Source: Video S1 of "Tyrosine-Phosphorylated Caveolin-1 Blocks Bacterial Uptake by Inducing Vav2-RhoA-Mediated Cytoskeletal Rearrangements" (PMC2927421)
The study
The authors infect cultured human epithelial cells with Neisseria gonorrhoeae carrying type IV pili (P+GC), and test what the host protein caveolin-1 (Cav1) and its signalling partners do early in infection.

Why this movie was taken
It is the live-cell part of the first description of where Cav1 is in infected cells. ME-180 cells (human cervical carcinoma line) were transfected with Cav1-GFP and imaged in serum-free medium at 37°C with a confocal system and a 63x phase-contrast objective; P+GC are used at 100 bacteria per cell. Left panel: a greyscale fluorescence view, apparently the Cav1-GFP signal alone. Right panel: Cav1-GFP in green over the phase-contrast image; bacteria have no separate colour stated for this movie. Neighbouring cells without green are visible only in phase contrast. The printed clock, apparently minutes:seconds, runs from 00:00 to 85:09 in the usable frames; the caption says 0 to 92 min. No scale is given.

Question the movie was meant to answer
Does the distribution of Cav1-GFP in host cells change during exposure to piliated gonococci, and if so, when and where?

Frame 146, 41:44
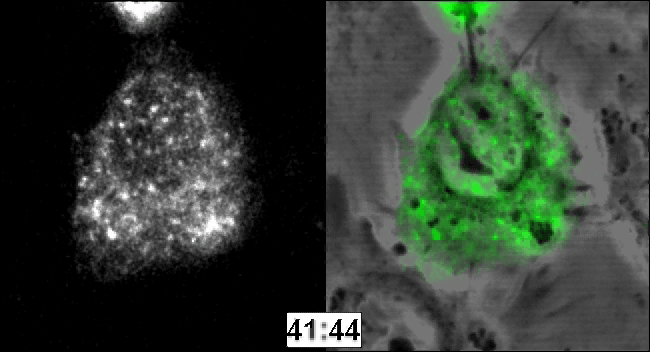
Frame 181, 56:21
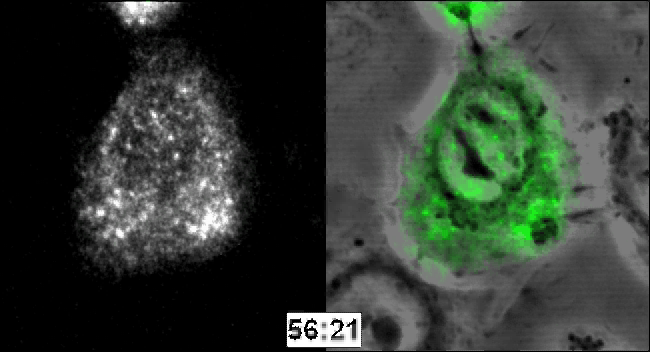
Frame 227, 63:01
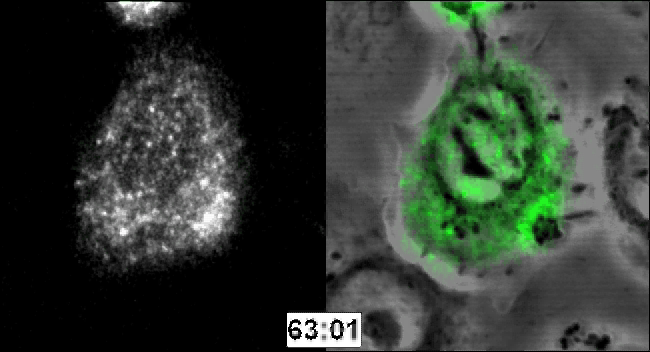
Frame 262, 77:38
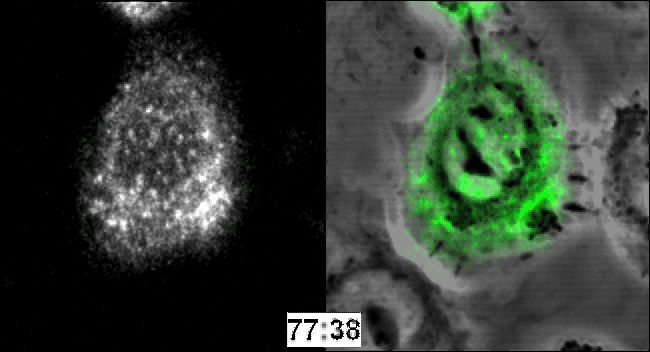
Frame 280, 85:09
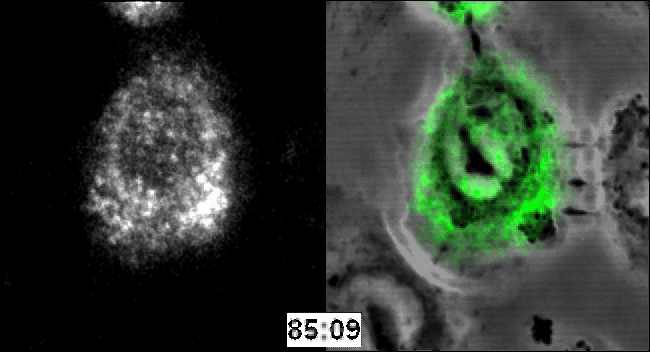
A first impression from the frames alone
The strongest Cav1 zone coincides with a flank that bears retraction-like fibres, so it could be a cell-rear signal. Seen: after about 60 min Cav1 is raised at the colony and also up the adjoining flank, where most of the edge has no obvious bacteria. The same flank carries several roughly parallel dark processes. Established: Cav1 is enriched at the rear of some migrating cells. Inference: part of the late accumulation may reflect retraction or polarity of the cell, with bacteria perhaps setting the direction, rather than local pilus signalling. The early patch, before the flank brightened, argues that this cannot explain everything.

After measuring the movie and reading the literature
Cell retraction alone does not explain caveolin band
In the one cell filmed, caveolin-1 built up beside a gonococcal colony and along the adjoining fibre-bearing side, but that side pulled back little and the sides far from the colony that pulled back most gained little or none, so a cell-rear signal is not supported as the main cause, although retraction or cell thickening may contribute.

The limits come first: this is one cell with one large colony and no uninfected control of equal length, so cause cannot be tested. The measurements can ask only whether the caveolin-1 pattern behaves as a cell-rear signal should.

The pattern is real. With frozen stretches left out and the signal measured in a band following the cell edge, Cav1-GFP beside the colony rises from 1.3 to about 2 times the cell-body level by 50 min. The adjoining flank climbs gradually from about 35-40 min, not abruptly at 60. Dark processes cross the gap on that flank and later shorten to spindle-shaped remnants.

The match with retraction is weaker than it looked. The cell contracts overall, losing 17% of its area with little change in total GFP. The left and lower left move in 24-32 px, the mid right flank only 6-8 px, and the sector beside the colony 18 px. Far from the colony, none of 5 strongly retracting sectors gained Cav1 by 1.2-fold or more (1 of 6 with the lowest contour), whereas 7 of 10 sectors near the colony did. Over the whole period, retraction does not predict gain.

Several results point the other way. Within short intervals retraction and gain do coincide (rho 0.25-0.39). With distance held fixed, retraction from 20-25 min correlates with gain (0.54-0.61). One late comparison reached 0.71 with one contour only. And distance from the colony, the preferred predictor, is itself not significant by circular shift. An edge moving inward over thicker cytoplasm would give part of the interval correlation, but that is inference without a volume marker. Retraction as a contributor therefore remains open.

The preferred reading, at about 55%, is accumulation starting at the colony and widening along nearby cortex, with thickening adding brightness. Unlabelled bacteria on the flank cannot be ruled out.

The source paper prints this cell in Fig 1B, and its 45 min panel already shows green up the right side without comment in the passages read. In fixed cells, recruitment to bacteria survives Vav2 knockdown and Rho inhibition, and non-piliated bacteria attract none. One uninfected cell in Fig S2A does show some edge enrichment. The nearest known case is Cav1 at retracting, fibre-bearing edges of HeLa cells rounding for mitosis, so the rear idea is sound biology. It is not supported as the main cause here.

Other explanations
1. Cell-rear or polarity signal as main cause of the flank part (about 15%; as a minor contributor it is open). For: fibre-like processes; sector 330; pooled interval rho 0.25-0.39; partial rho 0.54-0.61 from 20-25 min; 0.71 (p 0.06) for retraction versus gain from 55-62 min with the lowest contour, not reproduced with 0.4 (0.29) or 0.5 (0.10); Cav1 goes to retracting cortex in rounding HeLa. Against: retraction versus gain from 27-33 min is -0.13, -0.31, -0.39 and versus late level 0.09, -0.10, -0.27, none significant; no lead or lag (rho -0.18 to 0.03); the sector counts above; in fixed cells Cav1 recruitment to bacteria persists after Vav2 knockdown or Rho inhibition, though that tests colonies, not this flank.
2. Thickening or focus as sole cause of the flank part (about 22%). For: area down 17% with integrated GFP nearly constant, nuclear-side rims brighten late, and an edge moving in puts the band over thicker cell, which would also produce the positive interval correlation. Against: flank rises 1.4-1.8x while far left stays 0.8-1.1x. No volume marker.
3. Unseen bacteria on the flank (about 8%): some dark dots there, not countable.
4. Display scaling or bleaching: does not explain a one-sided change.

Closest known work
Nearest: PMC4910015 (opened): in HeLa cells rounding for mitosis, Cav1 is recruited to rapidly retracting edges at the base of retraction fibres, and retraction speed correlates with cortical Cav1. Same: cervical line, Cav1, fibre-bearing retracting edge. Differs: mitosis, no bacteria; here the whole-period relation is absent and only a weak interval one is seen. Left as new: only the unproven one-sided spread of Cav1 beyond a gonococcal colony.
PMC2927421 (source, opened): same cell and colony recruitment; no edge analysis found.
PMC6863396 (opened): caveolae form at the low-tension rear of fast cells in 3D, RhoA-linked; no infection.
PMC11509677 (opened): caveolae at the RPE1 rear; rear retraction promotes accumulation; no infection.
PMC3323582 (opened): Cav1 at the rear in fibroblasts and astrocytic cells, not in two metastatic lines.
PMC3662692 (opened): cites Cav1 recruitment by piliated gonococci; no polarity analysis in the passages read.
PMC2729722 (opened): PilC1 meningococci reduce ME180 motility; no Cav1 in the passages found.

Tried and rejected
Fixed-position time courses suggested a late fall at the colony (1.8 to 1.0); rejected because the edge moves inward and edge-following bands stay near 1.9.
Grey-level contour 12 includes blurred fringe. At grey level 25, depth 20, retraction versus gain was -0.64 (p 0.01) but late retraction versus late level +0.68 (p 0.01); ordinary p values overstate both because neighbouring sectors are correlated. The exact late interval rerun with relative contours gave +0.29, +0.13, +0.33 (shift p 0.29, 0.88, 0.47), so neither is relied on.
Circular-shift p of 0.06 in a check omitted the identity shift and used other sectors; a check corrects this (0.29 for the 0.4 and 0.5 contours).
Automatic phase-edge picking jumped between features. Phase kymographs were read by eye.
Pre-infection frames: only 16 min, slight spreading, different display, so not a retraction control. The top sectors were excluded: out of focus and joined to the bright cell.

